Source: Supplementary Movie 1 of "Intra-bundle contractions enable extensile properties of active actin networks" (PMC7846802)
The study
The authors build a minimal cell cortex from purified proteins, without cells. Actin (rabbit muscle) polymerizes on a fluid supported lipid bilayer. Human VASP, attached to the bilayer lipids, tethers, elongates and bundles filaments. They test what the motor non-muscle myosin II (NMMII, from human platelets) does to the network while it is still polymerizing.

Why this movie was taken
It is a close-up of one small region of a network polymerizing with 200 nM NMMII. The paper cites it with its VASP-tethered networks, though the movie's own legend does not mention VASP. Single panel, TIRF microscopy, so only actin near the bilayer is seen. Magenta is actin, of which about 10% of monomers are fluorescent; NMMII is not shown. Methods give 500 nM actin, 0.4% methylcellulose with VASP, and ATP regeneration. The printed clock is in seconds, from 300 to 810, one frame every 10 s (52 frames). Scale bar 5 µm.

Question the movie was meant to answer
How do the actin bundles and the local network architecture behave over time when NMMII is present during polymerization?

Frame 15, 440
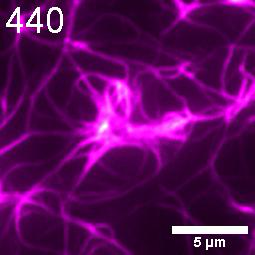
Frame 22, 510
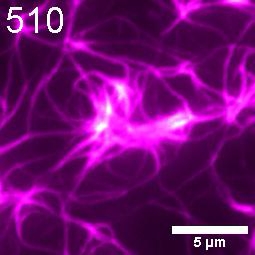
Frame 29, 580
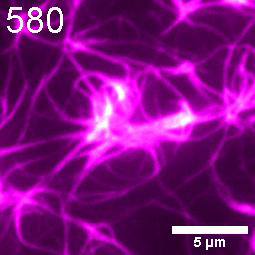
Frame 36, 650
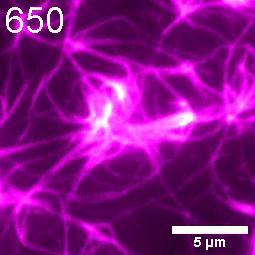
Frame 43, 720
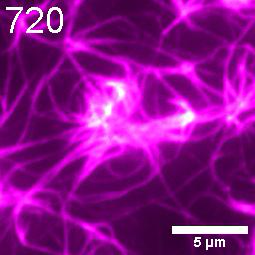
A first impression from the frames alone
A sharply bent strand straightens while its side attachment appears to slide along it. Seen: the corner persists until about 530 s, softens at 540 s and is straight by 560 s. By the earlier note the bend moves about 0.6 µm and the side strand's end ends close to the main strand. Inference: a lateral crosslink slipped under load, which would limit how far tension spreads and explain the nearly fixed nodes. Established: transient crosslinks can slip or rebind under force, and a bent bundle also recoils elastically. The event takes 10-30 s, slower than expected for simple recoil of a freed bundle in water, although methylcellulose and many membrane tethers would add drag.

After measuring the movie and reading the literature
A cornered actin strand straightens as its junction moves
In one event in a purified actin and myosin network, a sharply cornered actin bundle straightened within about 30 seconds while its junction with a side strand moved almost 1 µm; partial peeling of the side strand off the main bundle fits best, but the actin accounting closes only about halfway.

A test that peeling needs came out only half right, so that comes first. If the side strand simply peeled off the main strand, the actin it gains should equal the actin the main strand loses. It gains about 3700 brightness units and 0.9 µm, while the main strand loses about 1900 units over 0.5-0.7 µm. Peeling alone is therefore not enough, or the tracing is not accurate enough to tell.

The movement itself is real, in one event. A strand running between two clusters has a corner where a side strand joins from above. The bend shrinks slowly from 51° to about 22°, stays there until 530 s, and falls to 4° at 550 s and 1° at 570 s. The field does not drift and no frame is spliced. Meanwhile the junction moves down and left by almost 1 µm.

The first reader suggested that a crosslink slid along the main strand. A side strand of fixed length sliding by its end would not lengthen, and the main strand would not lose brightness where the junction passed. Both happen. Partial peeling of a side strand that had lain along the main strand explains the local loss and the bright new end piece. Leftward contraction of the brighter limb, carrying the junction along, could supply the rest: that limb brightens and the right limb dims slightly. I put peeling at 55% and this rival at 28%. VASP, motors and tension were not seen. With 10 s frames, the order of peeling and straightening, or a quick detachment and rebinding, cannot be resolved.

There is no independent repeat. The overview movie S3 shows the same event, because S1 is a crop of it with a clock 190 s apart. Of 22 other candidates viewed in S3, two resemble a corner release or moving junction by eye, without a brightness test. The movie without myosin shows no abrupt displacement after frame 15, but its density and small field prevent a conclusion about the motor.

The paper shows none of this in its five figures, but reports myosin-dependent splitting of VASP bundles in Fig. 3c-f, says it occurs across the network, and credits transient VASP links and the fluid bilayer. Receding zippers are measured in axons and actin zipping is known. What remains new is a single junction. The idea that it works as a fuse limiting tension is untested. Faster imaging with VASP and the two strands in different colours would settle the mechanism.

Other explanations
(1) Left-limb contraction or leftward shift carries the whole junction as a material point, with the side strand and right limb paying out or stretching, about 28% (alone or dominant): for, left limb brightens (+888) and right limb dims slightly (-374), and it can supply the half of the side-strand gain that peeling does not; side-strand profile shifts of 0-8 px are not excluded. Against, the side strand does not dim as stretching would require, and a full 13 px shift fits badly (rms 99, r 0.18 against rms 44, r 0.89).
(2) A fixed side-strand end slides along the main strand by crosslink slip (first reader), about 8%: against, the side strand lengthens and the main strand's brightness changes where the junction passed; sliding with pay-out is not fully excluded.
(3) Snap first, then rebinding or apparent following between frames, about 5%: tip stays at or near the main strand in the 540-570 s frames, but 10 s sampling cannot exclude it.
(4) Growth of the side strand with independent main-strand movement, about 3%: could add some of the unexplained +2302 units, but does not explain the local main-strand loss.
(5) Drift, splice, saturation, about 1%: checks and the same event in S3.

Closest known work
Nearest, opened: PMC7846802 (source): the same system, myosin-dependent splitting of VASP bundles with opening and closing. What is left as new is only one Y-junction that retreats while a corner straightens. PMC5478281 (opened, passages): axon zippers whose vertex advances or recedes under adhesion against tension, about 1 µm/min; same geometry, different material, forces measured there and not here. PMC4364982 (opened, passages): actin filaments and small bundles zip together in Mg2+-bundled networks, with relaxation of stressed networks; no motor, opposite direction. Abstract only: PMC3162599 (motors unbind fascin crosslinks), PMC3388086, PMC6615854.

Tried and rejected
Drift, splice, clipping: rejected. S3 as an independent repeat: rejected, S1 is a crop of S3. My first statement that lost and gained brightness match: withdrawn, because the length-integrated test gives -1940 against +3728. Left limb as sum of the other strands: fails. Full pay-out of the side strand: poor fit; partial pay-out not excluded. Motor dependence from S2: not established. The detector found 0 displacements in S2 after frame 15 (795 µm²) against 125 in S3 (6418 µm²), but S2 is denser, smaller and fills in late, and had 37 early hits. A detector run without output was repeated.

